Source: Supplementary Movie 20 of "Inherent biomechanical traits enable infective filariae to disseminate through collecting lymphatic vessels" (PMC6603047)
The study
The authors label live nematodes with fluorescent dye, inject them into mouse skin and image where and how they move. They use infective larvae of the parasite Litomosoides sigmodontis and, for comparison, nematodes isolated from soil (bacterium-feeders and plant parasites) that do not parasitise vertebrates.

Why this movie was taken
It belongs to the soil-nematode experiments. About 30 to 50 nematodes stained with TRITC (red, an amine-reactive dye) were injected into the dorsal ear skin of a mouse (female BALB/c for these experiments). The draining lymph node was examined 5 h later. Only a red channel is seen; the paper does not explain the broad red glow of the tissue. No lymphatic stain is mentioned for this movie. The first frame has a clock at zero and a 250 µm scale bar; the last is a closer view without either, so its time and scale are unknown. The frame interval, and whether the node was filmed excised or in place, are not stated.

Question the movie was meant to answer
Are any labelled nematodes detectable in the draining lymph node, and if so, where are they and do they move?

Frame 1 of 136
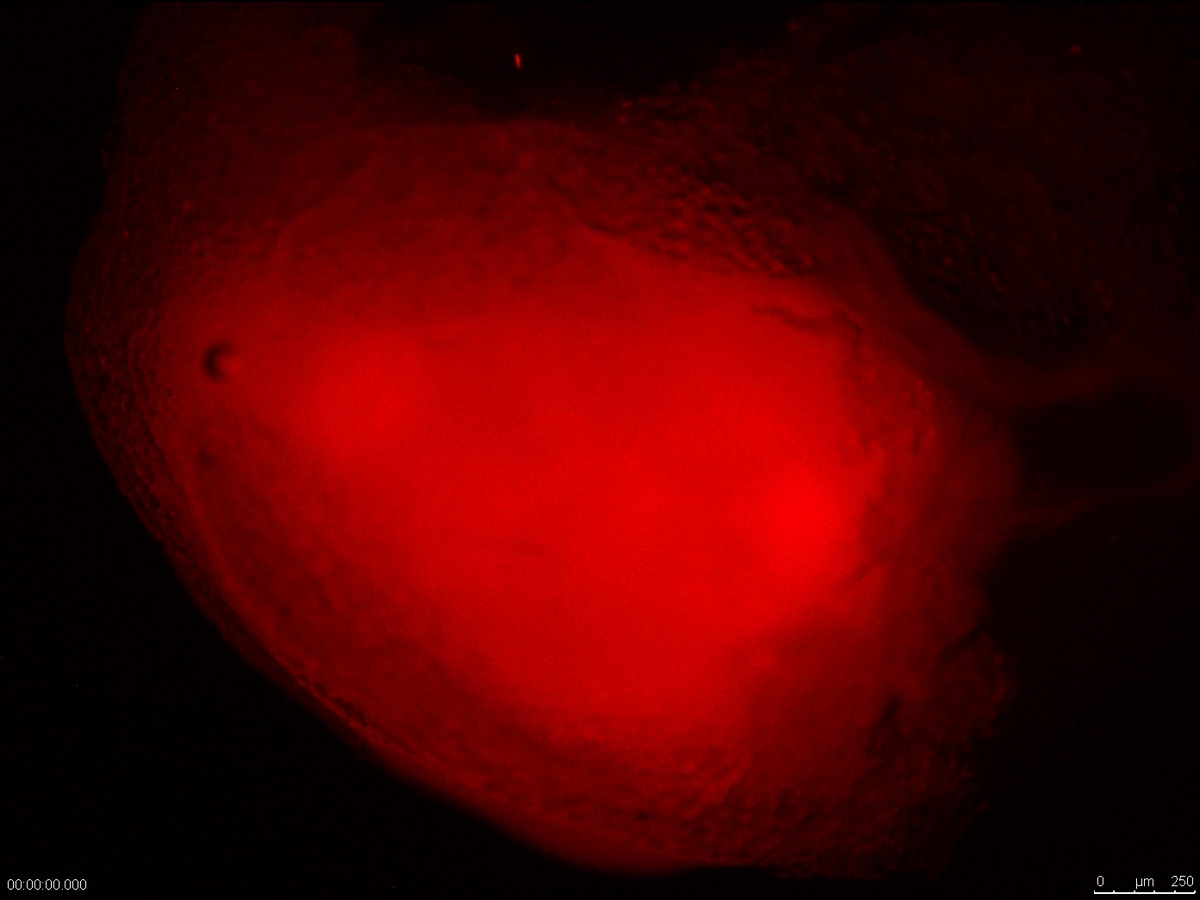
The lymph node draining the ear skin is a filter about 2 mm long, seen here about 5 h after stained soil nematodes were injected into the dermis. In mammals generally, skin fluid enters blind-ended lymphatic capillaries through overlapping endothelial flaps, then flows along collecting vessels into the node's subcapsular sinus. From there it percolates past macrophages and lymphocytes to the medullary sinuses and leaves through efferent vessels. A worm that got into a skin lymphatic could therefore arrive by the same route. Because these nematodes do not parasitise vertebrates, finding them here would mean that reaching the node does not require a parasite's specialisation.

At time zero, the node glows diffusely through its bulk, and no worm-shaped body stands out. A small blurred brighter smudge lies just inside the margin on the side away from the strands, but in a still it cannot be told from the mottled tissue around it. The pebbled surrounding tissue is probably fat, and the strands leaving one end may be vessels, though nothing labels them. The glow is probably largely autofluorescence, which related work reports for thick ear-draining nodes holding TRITC-stained worms [PMC6978462]; drained dye could add to it. A bright speck outside the node, only about 35 µm long, is too short to identify as a nematode. One frame cannot show movement.

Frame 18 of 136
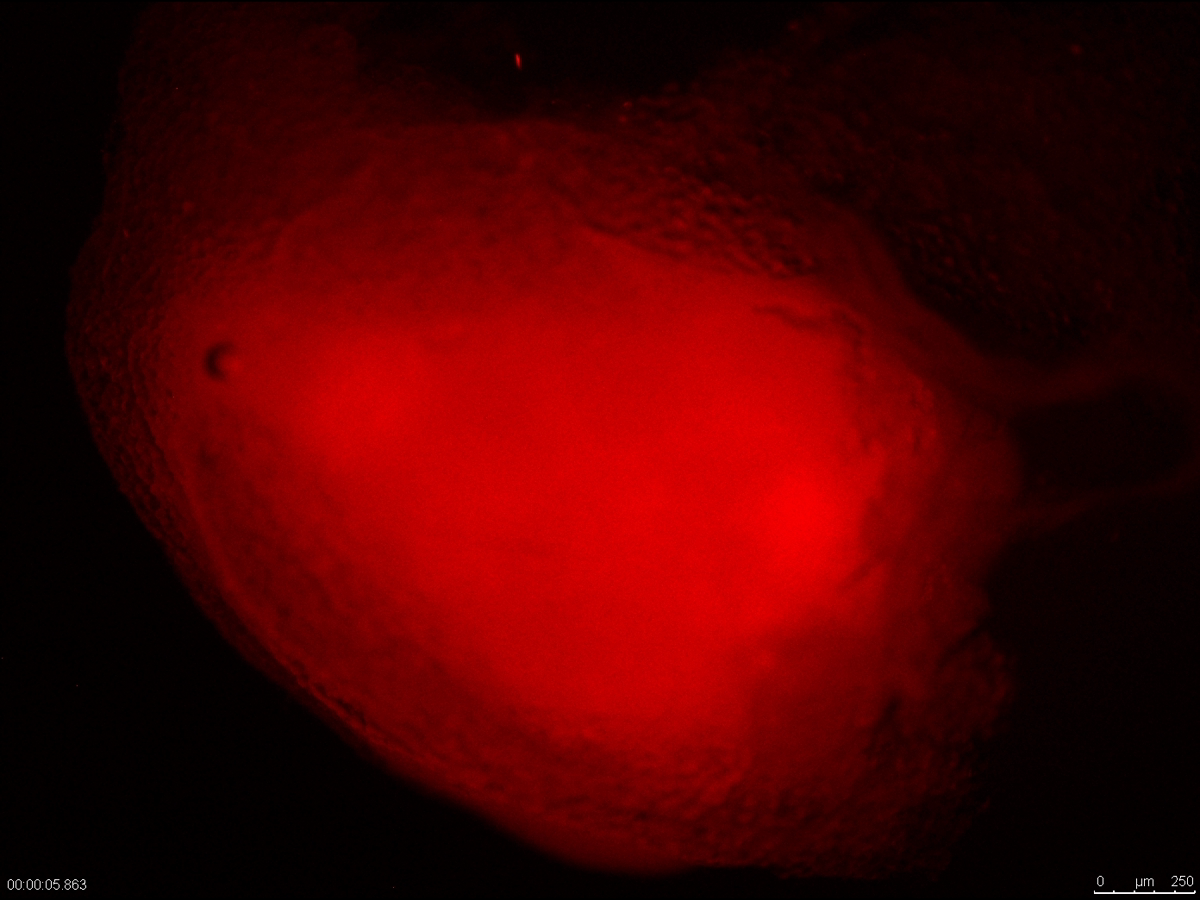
A small patch just inside the node's margin is moving while the rest of the node stays still, and it is probably a labelled nematode bending in place. It lies on the side away from the strands, beside a row of dark gaps, and its outline is blurred as expected for a bright body under scattering tissue. An elongated bright smudge about 50 µm across shrinks to a small spot within the first second, stays small for about four seconds, then flares and broadens at 5.5 s before starting to fade. Its brightness swings by about a tenth of the local glow, far more than in neighbouring tissue. Focus or tissue movement would alter its neighbours too, and they hold their pattern.

The changes come irregularly and from one frame to the next, within the half second to few seconds that nematodes such as *C. elegans* need for a bend. A contracting lymphatic is a less likely alternative, because no vessel wall moves with it. About 0.8 mm along the same margin, two weaker spots start about 5% dim and recover by about 3 s; this could be a second, deeper worm, but it is too faint to say. The two large brighter regions keep their place, so they show neither worm movement nor dye flow. The absence of breathing or pulse motion fits an excised node without proving it.

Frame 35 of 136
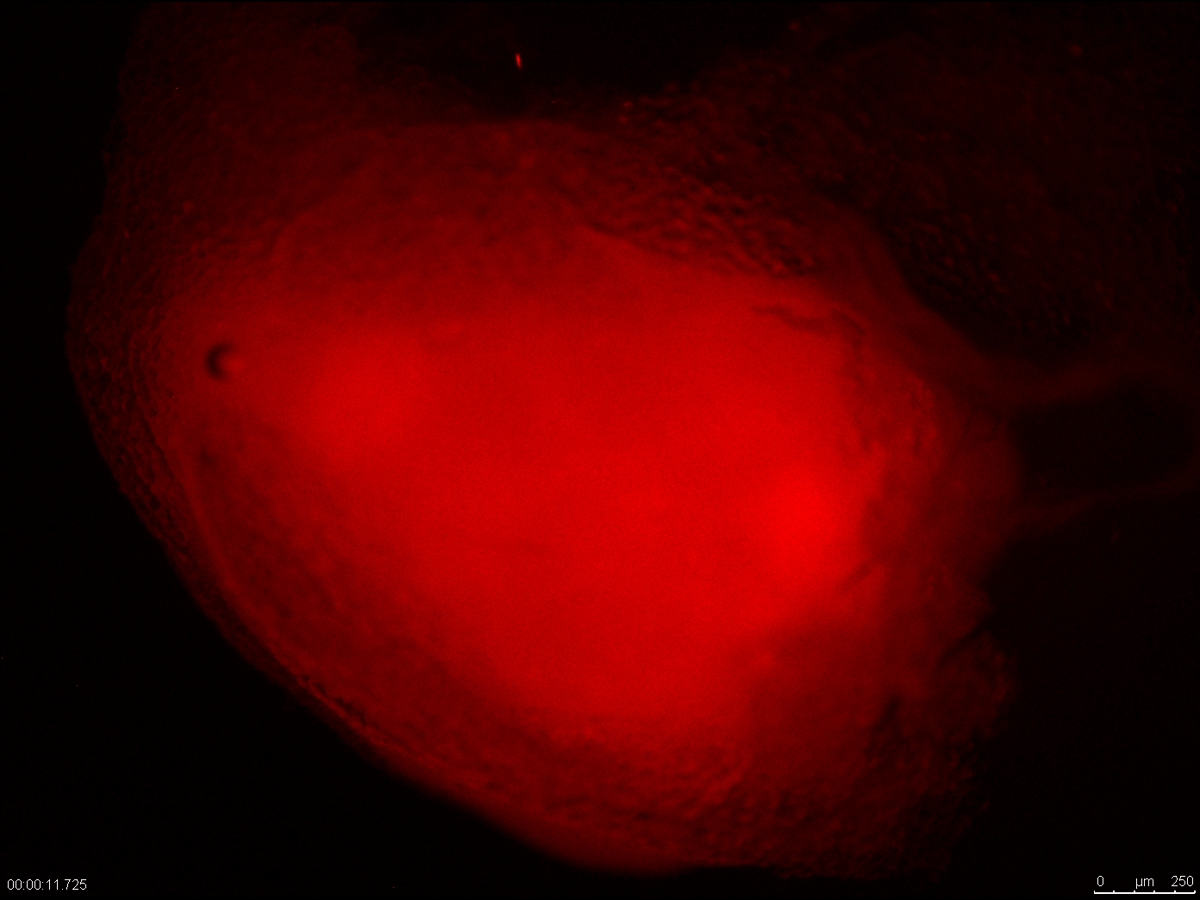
The probable nematode inside the margin now makes its largest movements so far. After a quiet moment, its blurred patch spreads from about 7.2 s to some 75 µm across by 8 to 9 s, then separates into two lobes about 60 µm apart and begins to rejoin by 11.7 s. Lobes that part and merge within seconds, without leaving the spot, would fit a body looping in and out of focus, so that different bends glow through the tissue in turn. The body cannot be traced end to end, so its length and its head are unknown.

A worm still bending would have working muscle and nerve after about 5 h in a mammal, despite the dye on its proteins. Bending without travelling suggests that it is confined. In mouse nodes the subcapsular sinus is on average only about 14 µm high and crossed by strands about 16 µm apart, a sieve that holds even 6 to 15 µm beads [PMC7048855]; a worm held there would behave like this, though its depth is not shown. The rest of the node, including the two large brighter regions, keeps its pattern. All of the glow dims together by about 3% from the start, as bleaching would do.

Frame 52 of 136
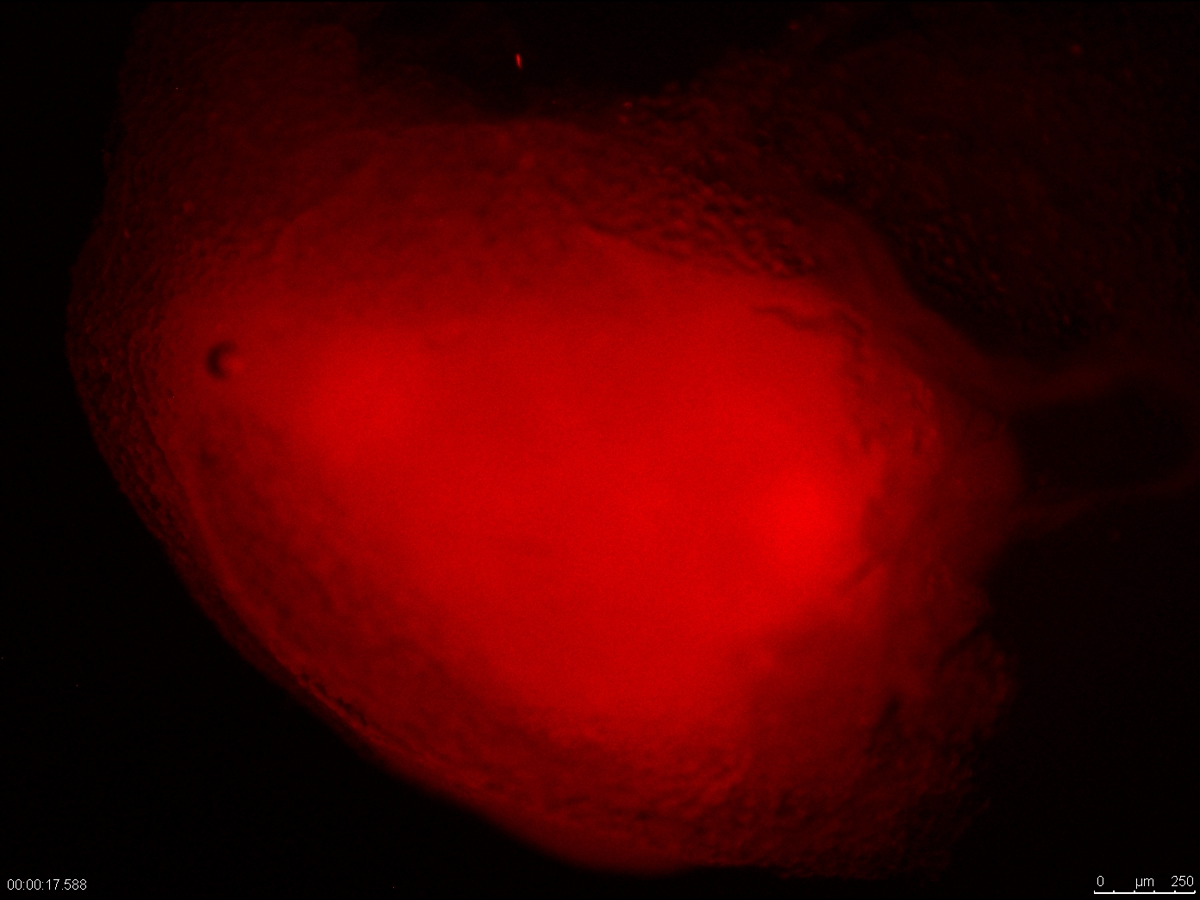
The probable nematode keeps moving inside the margin between 11.7 and 17.6 s, though less strongly than just before. Its blurred patch separates into two lobes, fuses again at about 15 to 16 s and parts once more, and at 17.6 s the lobe nearer the margin flares. The same two places brighten each time, which suggests a body coiling back and forth within a fixed pocket, not one pushing through the tissue. In other work, mechanical resistance lowers the bending rate of *C. elegans* [PMC4277086], so slow, uneven bending would be reasonable for a worm pressed between tissue layers.

The mottled tissue and dark gaps beside it hold their arrangement, so any pull on them is too small to see. Thin, dark, winding lines near the end where the strands leave keep the same bends throughout. They are probably surface folds or small blood vessels, in which haemoglobin absorbs light, since a stained worm should be bright. The general glow dims a little further, as expected from bleaching.

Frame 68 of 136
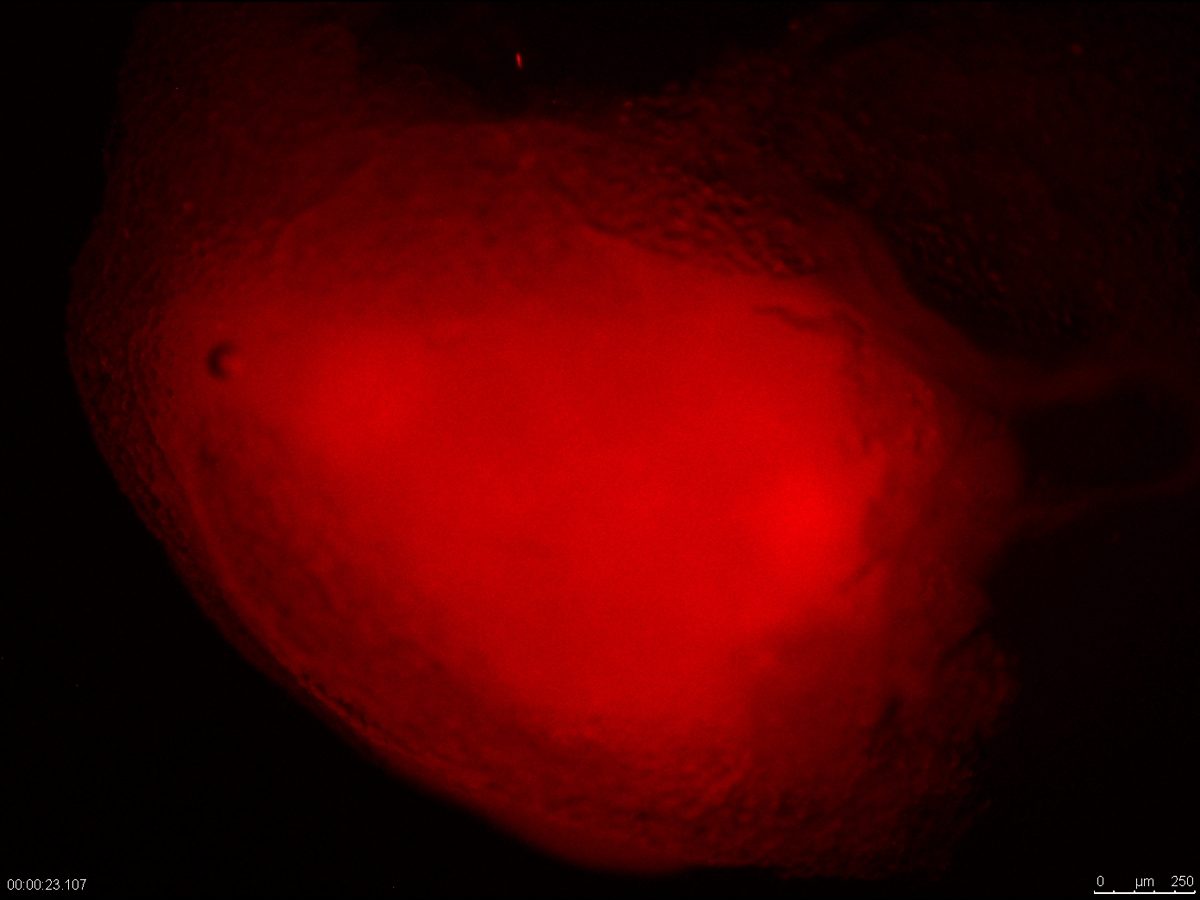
The probable nematode is still active at the margin as this view ends at 23.1 s. The lobe nearer the margin stays bright to about 19 s, fades for about a second, then brightens again and holds, while the second lobe remains about 60 µm away. It has stayed in one spot roughly 110 µm wide for the whole 23 s, so the movement is bending in place with no net travel. Its uneven timing, with bursts and rests, fits voluntary movement better than the regular beat expected of a pulse or a pumping vessel.

After a slow overall drift of under 3 µm is allowed for, the bulk of the node shows no other clear movement. Both large blurred bright regions keep their place, and the glow has dimmed evenly by about 5 to 6%, in keeping with bleaching. A still or deep worm elsewhere could remain hidden in lymphocyte-packed tissue that scatters light. The glow is weaker at the node's rim than in its middle, apart from a thin, slightly brighter line along the margin. In other work, macrophages of the subcapsular sinus capture particles arriving in lymph [PMC6413714], which could leave a bright rim, but capsule or a surface fold would look much the same here.

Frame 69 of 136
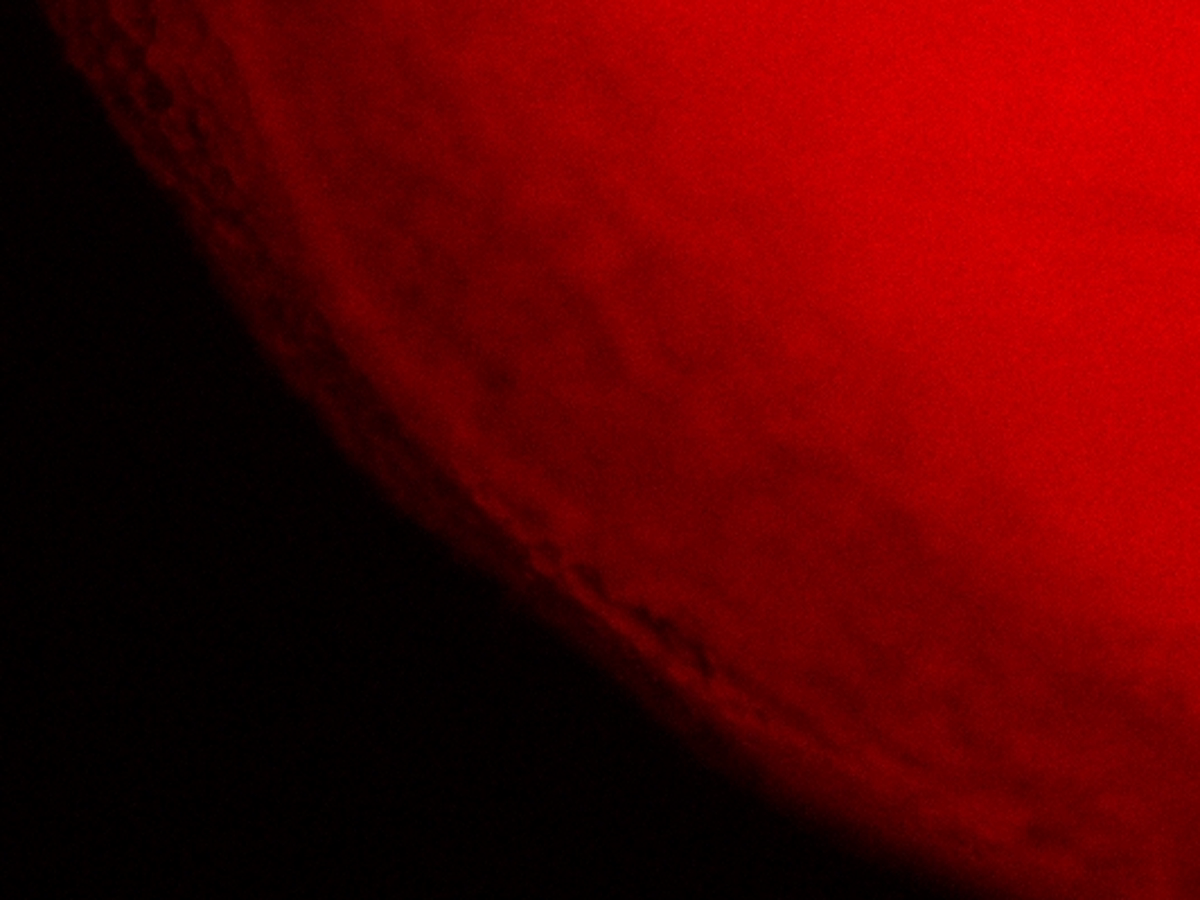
The same 23 s recording now starts again, enlarged about 2.6 times around the stretch of margin where the probable nematode is moving. It adds a closer look but no new biological time. The worm's patch is back in its opening form, an elongated bright smudge about 50 µm across just inside the thin line and beside the row of dark gaps. A stretched-out worm 300 µm long would cross about a quarter of this field, so the patch would show only part of such a body or a coiled one.

The outermost tissue contains small rounded units, probably fat cells, and a thin, slightly brighter line runs just inside it. The line could be the capsule, a surface fold or material in the subcapsular sinus, and nothing here separates these. The patch lies some 40 µm inside it as seen from above. In related work, stained filarial larvae in the ear-draining node occupied the subcapsular sinus [PMC6978462]; this position fits that, but a view through a curved edge cannot give depth.

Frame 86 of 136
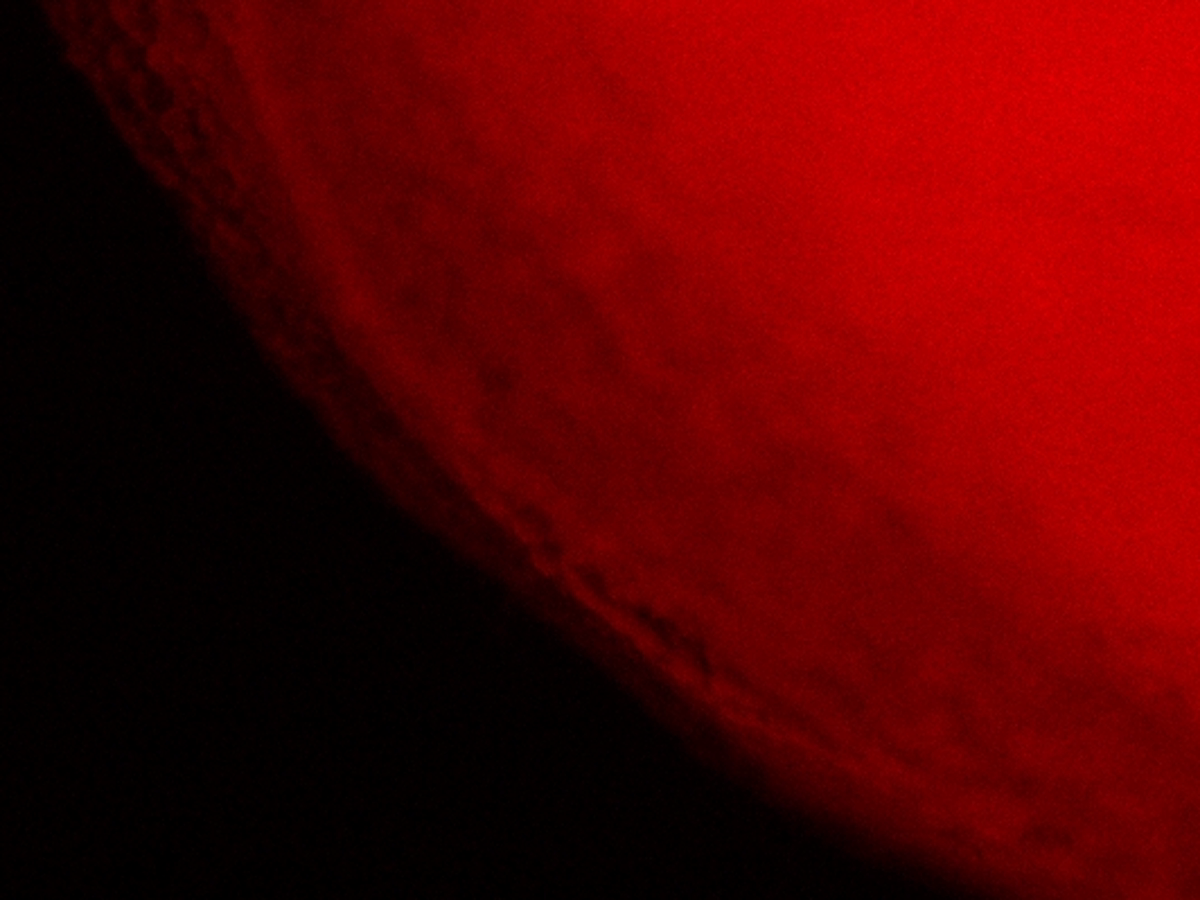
The close view shows the probable nematode's first 5.9 s more clearly. Its elongated smudge collapses to a small spot within a second, rests, and then swells at about 5.5 s a little farther from the margin. In its place the tissue beneath darkens and brightens, while dark gaps only some tens of micrometres away do not follow. A movement this local argues for a separate body acting on its own, not for the node shifting.

The small rounded units, probably fat cells, the thin line and the mottled zone keep their sharpness and arrangement, so focus is steady and cannot explain the patch. The patch never shows the crisp edges expected of a stained worm lying on the surface, so the worm probably lies under some tissue. Whether it has crossed from the sinus into the lymphocyte-filled interior cannot be judged.

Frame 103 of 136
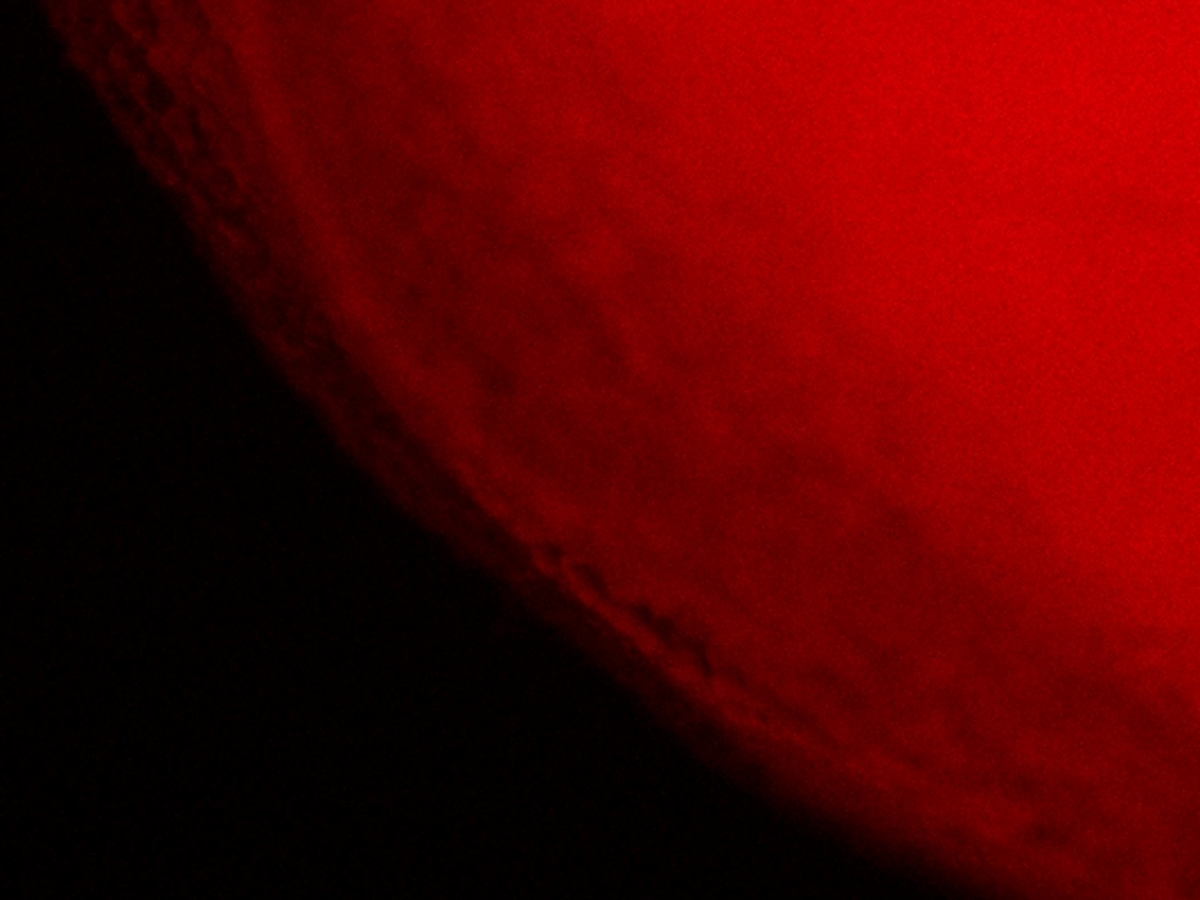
The close view repeats the probable nematode's strongest movement, from 5.9 to 11.7 s. From a small spot it spreads over about 75 µm, brightens, and separates into two lobes about 60 µm apart before they begin to rejoin. The lobes lie roughly side by side, one nearer the margin, with darker tissue between them. Two bends of one body rising toward the surface would look like this; two worms lying together could too, and the blur does not separate these.

The thin line, the fat-like units and the mottled zone keep their pattern and sharpness, so the worm is not visibly deforming the margin or pushing onward. In mammals generally, afferent lymph enters the subcapsular sinus just beneath the capsule, so a worm carried in by lymph would arrive there first and might lodge if too large to pass deeper. The position and the confined bending both fit such lodging, without proving it.

